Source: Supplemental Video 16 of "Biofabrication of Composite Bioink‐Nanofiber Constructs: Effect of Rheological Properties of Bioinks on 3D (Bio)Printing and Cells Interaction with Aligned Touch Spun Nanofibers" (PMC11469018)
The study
The authors build multilayered constructs by alternating touch-spinning of aligned polycaprolactone (PCL) nanofibres with 3D printing of cell-laden inks (alginate, carboxymethyl cellulose, laponite and blends). They measure ink flow properties and examine how mouse BALB/3T3 fibroblasts behave with the fibres.

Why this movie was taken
It is the condition without a hydrogel ink. Fibroblasts are suspended in cell culture media (on-screen label "Cell culture media") and cultured between layers of touch-spun PCL fibres. Imaging is brightfield at 40×, with no fluorescent marker, in a stage-top incubator (37 °C, 5% CO2), starting directly after fabrication. The main view has a close-up inset of a few cells at top right. The printed clock (hh:mm:ss:ms) runs from 00:00:00:00 to 23:26:02:13 in the last usable frame; the frame interval is not stated. Scale bar 100 µm; whether it applies to the inset is not stated.

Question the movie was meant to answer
How do fibroblasts in plain culture medium behave around the fibres over about a day, in shape, position and contact with the fibres?

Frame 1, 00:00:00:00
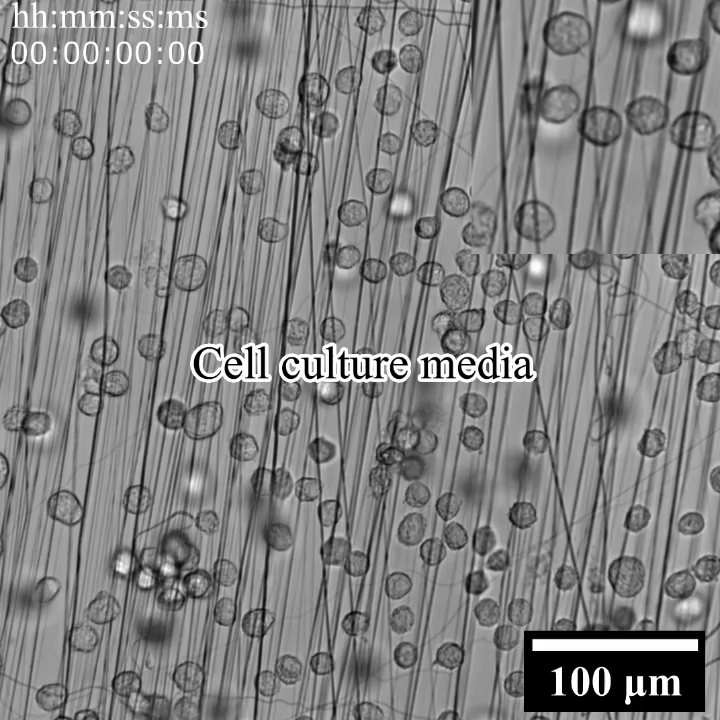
BALB/3T3 fibroblasts, mouse connective-tissue cells that need anchorage to grow, have just been placed among aligned polycaprolactone fibres with only culture medium around them. In other work, such cells settle and bind, through integrins, the fibronectin and vitronectin that serum or the cells themselves deposit on a surface; adhesions then link to actin, the cell spreads, and on fibres it usually elongates along them by contact guidance. Bare PCL is hydrophobic and offers no integrin ligands of its own, so attachment here probably depends on that adsorbed protein. Without a gel to hold the cells in place, the movie tests whether they find, grip and follow the fibres over a day.

At time zero the fibroblasts are still in the rounded state of suspended cells, with cortical tension keeping them near-spherical, roughly 15–20 µm across, and no lamellipodia or elongated bodies are evident. Most are single, some touch in small clumps, and blurred cells above or below the focal plane show that the population occupies several depths. Many overlap fibres, including cells in the inset with a fibre line crossing them, but brightfield overlap cannot establish adhesion. Several outlines are slightly bumpy, possibly from membrane folds or small blebs left by detachment.

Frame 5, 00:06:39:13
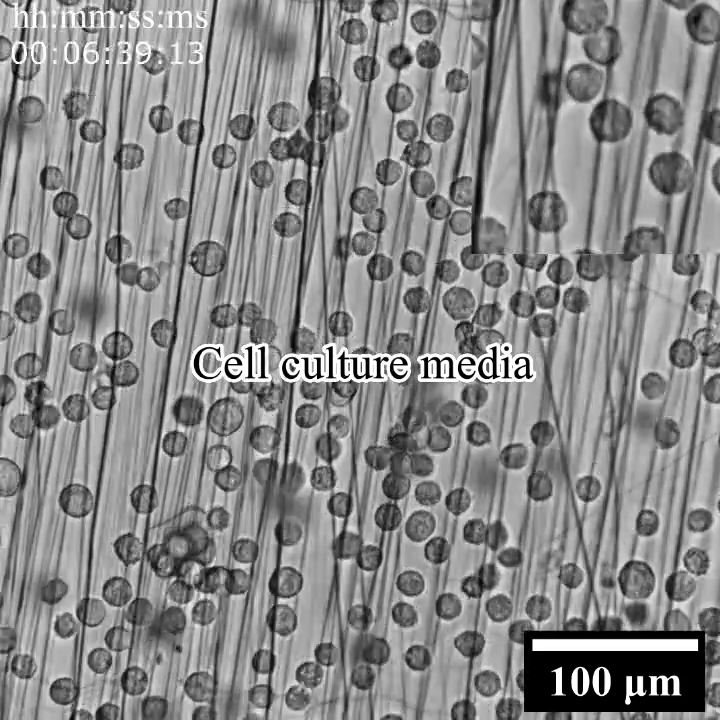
Gravity is probably settling the fibroblasts into the fibre layer, since nothing in plain medium holds them up. Over these first 6 min 39 s the focal plane gains many cells, with most of the visible filling-in done by 3:19, while the bright, defocused cells disappear. In the inset a new cell occupies a gap among its neighbours by 3:19 and stays there. A 16 µm cell about 5% denser than medium should sink at very roughly 10 µm per second, or about 2 mm in 3:19, so this timing fits, although a focus shift, suggested by the softer fibres, could account for part of the gain.

Several cells that were oval or uneven now look rounder, probably as cortical actomyosin tension recovers after handling; others keep rough, finely bumpy edges. None has spread or elongated. Many recognisable cells keep roughly the same neighbours and fibre overlap as the field shifts, which suggests they are resting on something but does not show integrin adhesion. Spreading usually takes tens of minutes or longer.

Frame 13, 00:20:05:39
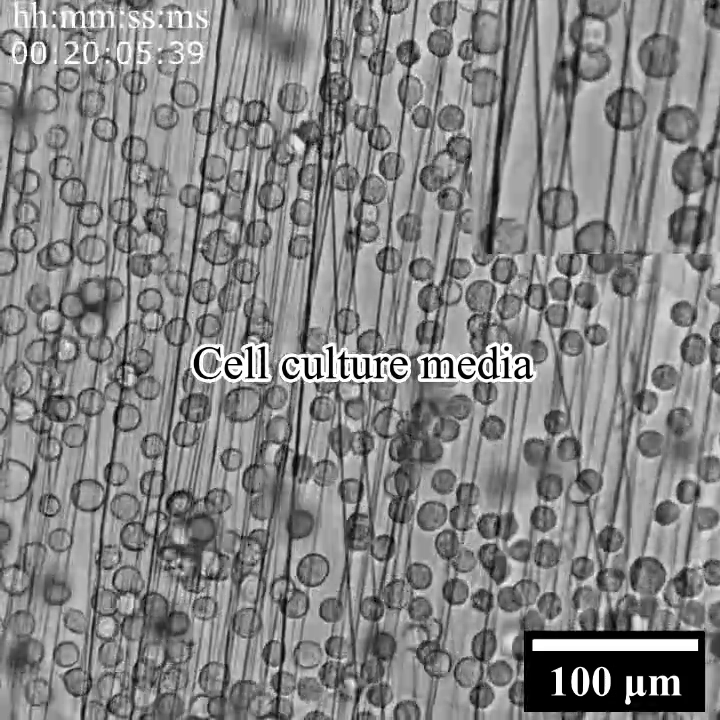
The fibroblasts are still collecting in the fibre layer, so settling continues well beyond the early filling-in. Many more cells are in view by 13 min and more again by 20 min, and some now overlap at different depths, probably as late arrivals from higher in the medium land among or on those already there. Uneven focus across the layer may exaggerate the gain.

Individual cells remain suspended-type spheres. Many have smoother outlines than at 6:39, including in the inset, which fits membrane folds or blebs being drawn in as the actomyosin cortex evens out, although focus also affects edge texture. None sends out a lamellipodium or elongates along a fibre.

Contact appears uneven: the inset cell over the crossing fibres keeps its place as the field shifts, whereas a lower neighbour seems to slide sideways relative to the fibres. That weakens any idea of general firm adhesion; gravity, crowding and perhaps a few early integrin bonds could hold the stationary cells.

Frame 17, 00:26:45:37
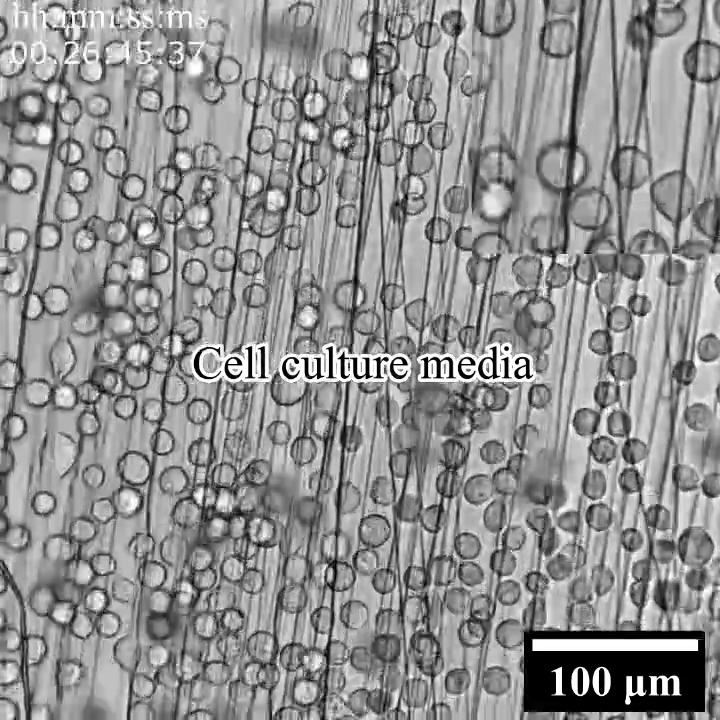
A small minority of fibroblasts are now losing their spherical shape, possibly the first sign that some are gripping the fibres. The inset cell I thought was sliding sideways is peaked by 23:25, and at 26:45 it is a teardrop tapering to a point on a fibre. In other fibroblasts, early integrin contacts at a few points let actomyosin pull the membrane taut, so this may be local anchorage; pressing against a fibre could give a similar form. Near the edge of the field, a large cell that was round at 20 min is now half-moon shaped, and its neighbour is lens-shaped with two points. That neighbour already looked pointed at 20 min, so my statement that none had departed from a sphere was too broad.

Most cells stay round. They keep their neighbours as cells and fibres shift together after 23:25, which suggests they are resting in the mesh. More bright-centred cells appear, either newly settled at another depth or revealed by refocusing.

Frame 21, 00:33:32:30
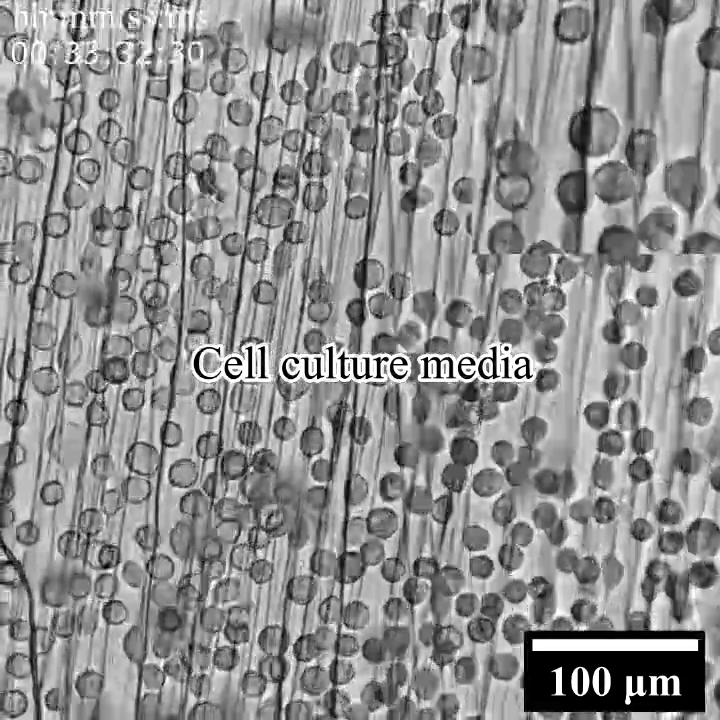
A few more fibroblasts seem to be engaging fibres, while most remain unspread spheres. The inset teardrop keeps its tapered point on the same fibre as both shift together, which strengthens the case for local anchorage over a chance shape. The cell beside it is still nearly round at 30:05, but by 33:32 it is narrower and draws out along the fibre beneath it. Early integrin bonds under actomyosin tension would probably give this tapered form, though pressing or wrapping against the fibre could too. Near the edge of the field, the large half-moon cell becomes a broad, pale patch between two fibres by 33:32. It may be flattening as a sheet held on both sides, so fibre-aligned tapering is not the only early route, although refocusing exaggerates its fading.

Grip is uneven: the large round inset cell crosses its thick fibre, which passes near one side at first and near the other at the end, so it has probably rolled or slid, unless defocus displaces the image.

Bright centres fade across the whole field as cells darken, so I now favour refocusing over new arrivals for the bright-centred cells noted earlier. Numbers show no clear further gain.

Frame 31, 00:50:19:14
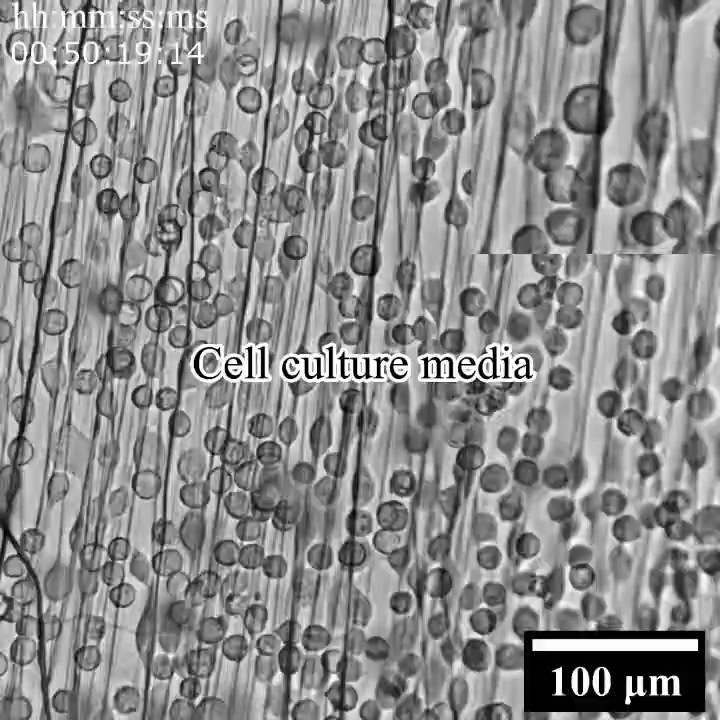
A growing minority of fibroblasts now appears to be adhering to the fibres and spreading along them. In the inset, the cell that was narrowing at 33:32 is a teardrop by 40:12 and a slender two-pointed spindle by 50:19. The cell against the thick fibre lengthens along it by 40:12, then becomes thin and pale, as expected of a flattening body. The earlier teardrop is also paler and broader, apparently filling the gap between fibres.

Similar lens and spindle shapes now lie across the field, nearly all aligned with the fibres. Integrin contacts confined to these narrow tracks probably bias actin-driven spreading along them, the start of contact guidance. Progressive drawing-out at both ends makes simple pressing against a fibre less likely. Sharper focus after 40 min exaggerates the apparent rise in number.

Most cells remain spheres, including the large inset cell touching its thick fibre, so contact alone does not yet trigger spreading.

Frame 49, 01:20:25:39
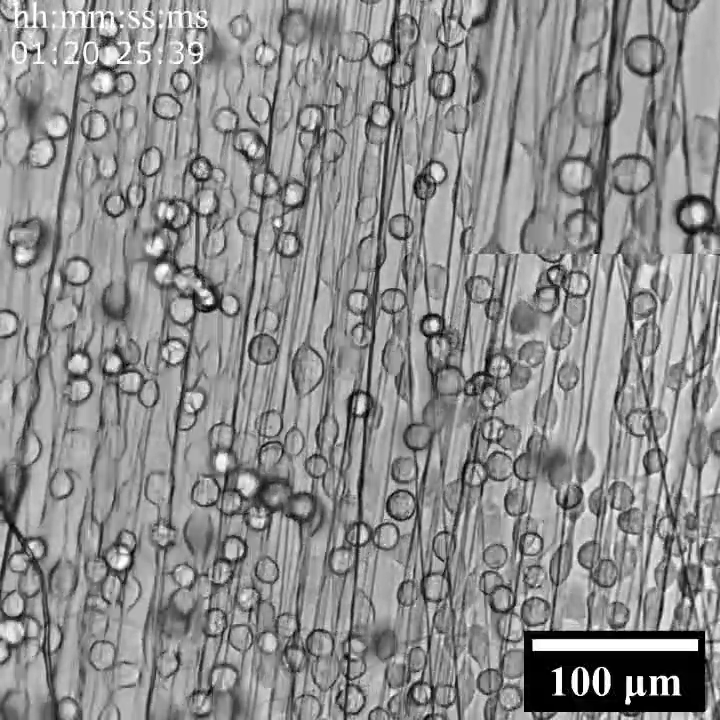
More fibroblasts are moving from settled spheres to adhered, fibre-aligned bodies, but each starts on its own schedule. In the inset, the cell left of the large sphere is still round at 53:39, lens-shaped by 1:07, and a longer, paler outline along the fibres by 1:20. The large cell on the thick fibre stays round until about 1:13, then turns paler and slightly oval. My earlier doubt that contact leads to spreading may therefore reflect a delay, probably the time needed to accumulate enough integrin bonds and actin protrusion to overcome cortical tension. The persistent teardrop keeps its pointed ends, which supports stable anchorage.

Many other cells remain spherical, including two in the inset close to fibres. Bright round cells, some in chains and clumps, probably sit above the focal plane, resting on neighbours with less fibre contact. A refocus near 1:00 lightened the whole population, so I rely on shape rather than paleness alone as evidence of flattening.

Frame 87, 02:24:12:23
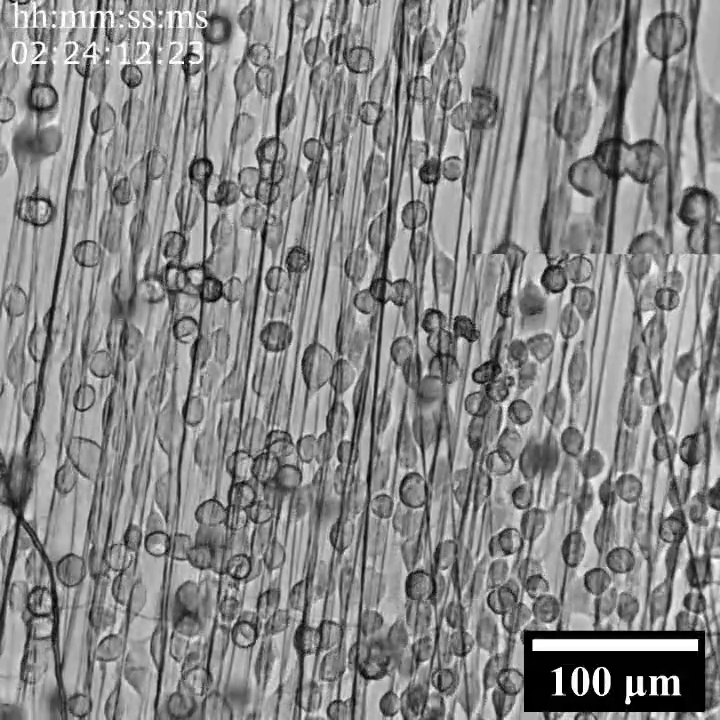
Fibre-guided spreading is now common among the settled fibroblasts: many more are lens- or spindle-shaped along the fibres, often several in file on one track. Sharper focus than at 1:20 helps reveal them, but one inset cell at the lower left shows real shape change. It is broad and pale at 1:20, oval by 1:40 and by 2:24 a long, slender body tapering up its fibre, its lower end hidden by the inset edge. This is expected if actin protrusion extends along the fibre while integrin contacts hold the cell.

Round cells behave differently. Beside the inset's thick fibre, spheres change places repeatedly, and three end in a touching row across it by 2:14. The bright chains also regroup into compact clumps. These cells are probably weakly bound, rolling or being nudged, with cell–cell contact (perhaps cadherins) keeping some together. The large upper inset sphere stays round throughout, so the delay before spreading varies widely. A few dark, crumpled cells persist without spreading and may be damaged.

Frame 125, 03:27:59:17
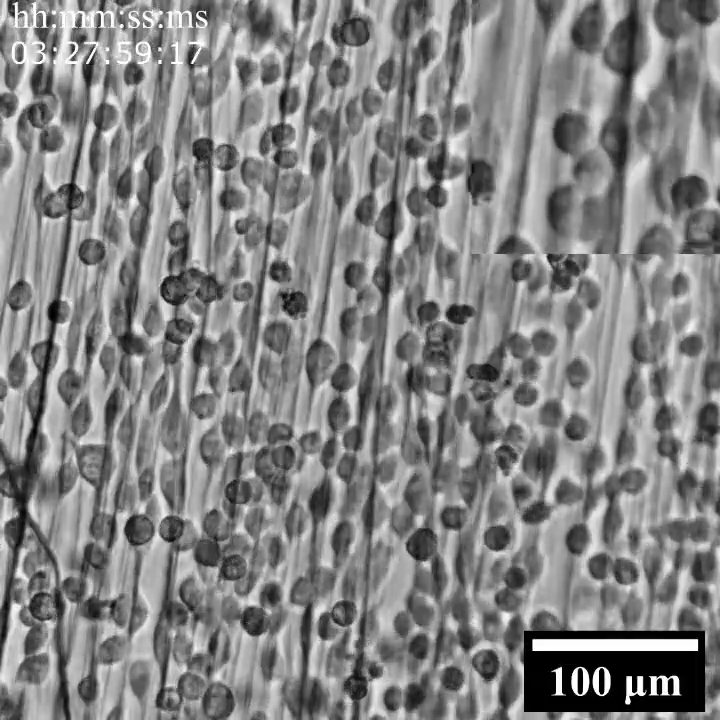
Round fibroblasts that had been loosely held are now joining the spreading population. In the inset, the touching row of three across the thick fibre breaks up, so the bonds between those cells were weak or short-lived. Its right-hand member turns oval by about 2:47 and is a pale lens along the fibres by 3:07, while the middle one is still round on the thick fibre at 3:07 but tapers along it by 3:17. The likely sequence is that each cell accumulates integrin bonds on a fibre until these outcompete neighbour contacts and cortical tension. The large oval cell near the left edge becomes angular, with corners at fibres on either side, as expected if it is anchored at several points and pulled taut between them.

The raised clumps loosen and regroup, probably as members settle onto fibres. The dark, crumpled cells still do not spread, which strengthens the case for damage. The final frame's generally darker, rounder cells reflect defocus, not detachment, since lens shapes were clear at 3:07.

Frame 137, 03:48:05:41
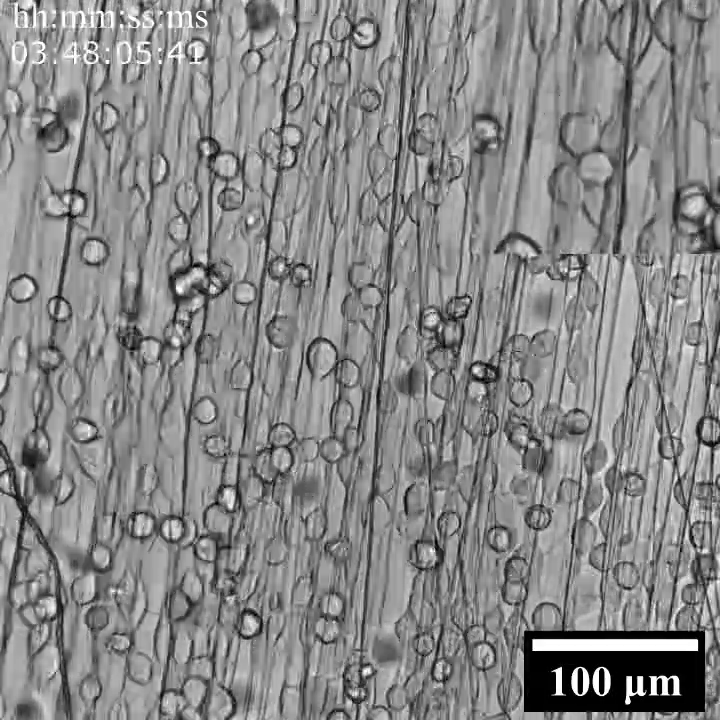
The population now splits into firmly held, fibre-aligned fibroblasts and thicker, unspread ones that still move about, some of them in poor condition. Refocusing at 3:31, and again just before 3:48, helps show this: spindles and lenses fade to thin outlines along the fibres, while spheres stand out as bright, refractile bodies. This fits flattening in the first group, since rows of lenses were plain throughout 3:31–3:44 in nearly constant positions.

Extension is not always steady. One fibroblast right of centre draws out a tail along a fibre by 3:34, then looks blunter by 3:41, possibly because actomyosin pulled back a protrusion whose adhesions failed. Cells in the raised clumps, including one at the inset edge, regroup within minutes, so their contacts remain weak.

Sharper focus divides the dark cells into two kinds. Some, notably a two-lobed pair, show smooth, bright-centred outlines and may be intact but unspread. Others in the lower right are truly ragged: two have spiky or granular rims by 3:31, and a neighbour that was smooth at 3:31 is rough-edged by 3:38–3:45. Vigorous blebbing is the likely reading, with early death possible; brightfield cannot establish viability.

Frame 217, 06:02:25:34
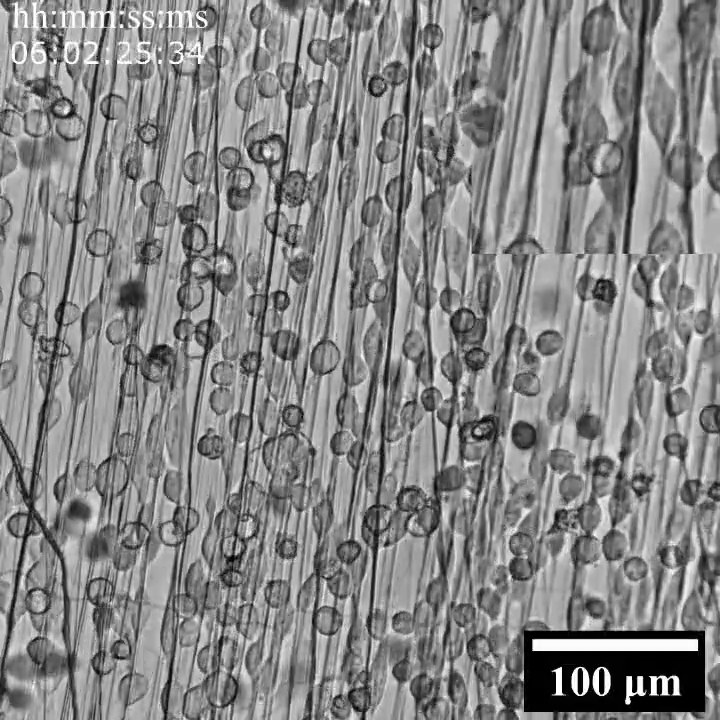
Fibroblasts on the fibres mostly hold what they have gained, but some cells perched among them spread and round up again, and a few are breaking down more than six hours in. In the inset, lens-shaped bodies beside the thick fibre persist or broaden along it, as expected if integrin adhesions there are stable. Beside them, a cell that is round at 4:49–5:09 becomes a pale, elongated body by 5:19, stays so until about 5:46, then is oval at 5:49, round at 5:52 and a bright sphere by 6:02 in nearly the same place. Its adhesions probably formed and then failed, letting cortical tension round it; it may have had only neighbours and little fibre to hold. Other spheres move: the dark-outlined one at the inset's right edge leaves by about 5:08, and the central raised clump loosens into a column by 5:15. The sphere at the lower inset edge stays round throughout.

Fibroblasts on protein-coated flat surfaces usually spread within a few hours, so the lag here probably reflects sparse ligand and narrow fibres, with some cells resting on others. The crowd of dark round cells after 4:08 largely reflects refocusing.

Ragged cells are now several in the right half. One joined pair is granular by 4:08 and spiky by 4:35, a single cell keeps a spiky rim, and a third, still compact at 4:22, is an irregular granular heap by 5:08 that never re-forms. Sustained blebbing and probable death fit best, although brightfield cannot prove it.

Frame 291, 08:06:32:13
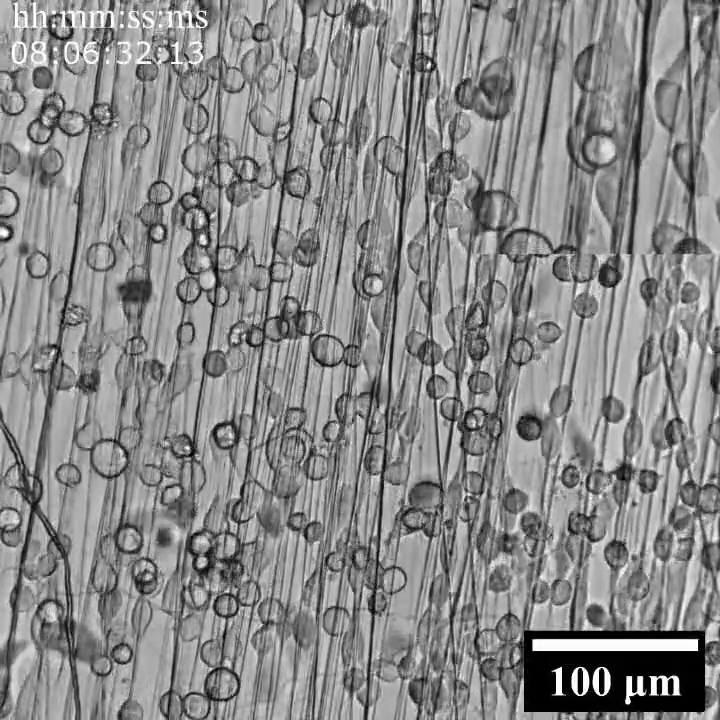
The culture has reached a slow, mixed state: fibre-anchored fibroblasts mostly persist, few new ones spread, and some that never spread are now breaking down. In the inset, the teardrop beside the thick fibre keeps its taper, while round cells occupy the spot over its upper neighbours throughout without flattening. They probably rest on other cells and reach too little fibre-bound protein to build adhesions. The general paling of lenses after 6:42 is refocusing, not detachment.

Anchorage is still reversible. Just below the inset, a fibroblast in an open gap is drawn out most finely along its fibre at about 7:13, shortens to a lens and is a short, blunt oval by 8:06, probably because its end adhesion failed and actomyosin pulled the tail in. A dark sphere beside it stays round and in place.

Two smooth cells lose their integrity. Beside a cluster of spheres near the upper left edge, a sphere that is smooth until 7:03 has projections at 7:06, pales and shrinks by 7:13, and is a ragged, granular mass from 7:16 on. Below the open gap, a smooth cell wrinkles at 6:26, is ragged by 6:43 and is ringed with particles by about 7:00, leaving a compact body with granules around it. Change within about 15 minutes resembles apoptotic blebbing and fragmentation or membrane rupture; for the second cell, neighbouring debris may add to the granules. The three-cell cluster itself stays together for the whole two hours, so not all contacts between spheres are weak.

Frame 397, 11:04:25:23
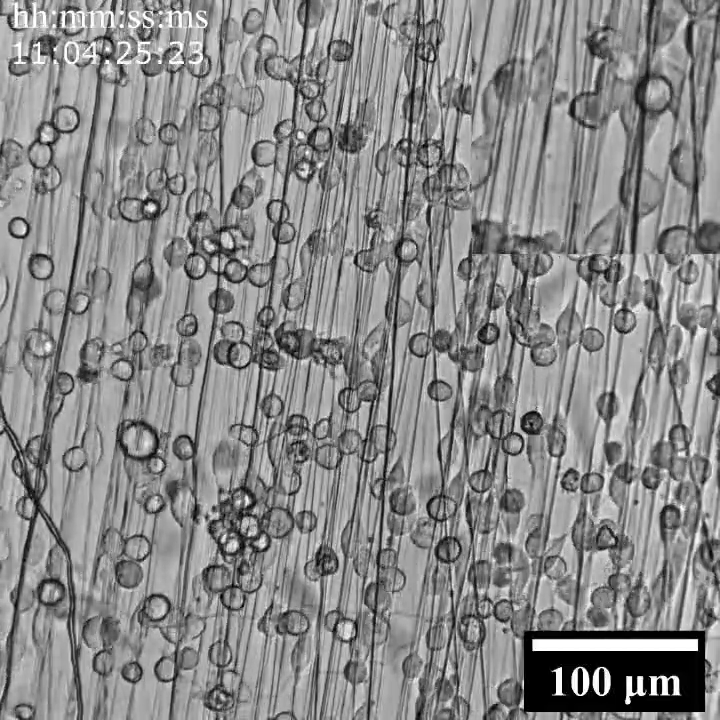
The population is diverging further: a few fibroblasts still begin to spread as late as ten hours, while some that never spread look unhealthy. Below the inset, one cell of a touching pair is still round at 9:37, oval by 9:50 and two-pointed along its fibre by 10:04, then holds that form. Its partner stays spherical, so differing fibre contact or adhesion, rather than time alone, probably decides who spreads.

In the open gap, the blunted cell gains company. A pale spindle on the same fibres contracts to a plump teardrop by 8:13, the two touch from then on, and by 9:07–9:34 they overlap as one broad body, later a blunt oval or diamond along the fibre. Both have probably lost end adhesions and been drawn together by contraction or cell–cell adhesion; whether they remain two cells cannot be told.

The dark sphere beside them shrinks within minutes around 9:14–9:20, from about 16 to 12–13 µm across, and has an uneven interior by 9:27. So fast a volume loss would suit apoptotic shrinkage. The compact, once ragged cell farther down roughens again by 9:37–9:44 and stays spiky. In anchorage-dependent cells, prolonged lack of integrin signalling can trigger apoptosis (anoikis), a possible cause here, although brightfield cannot confirm death.

Beside the inset's thick fibre, spheres still shift without spreading, while the lower central cluster becomes more compact.

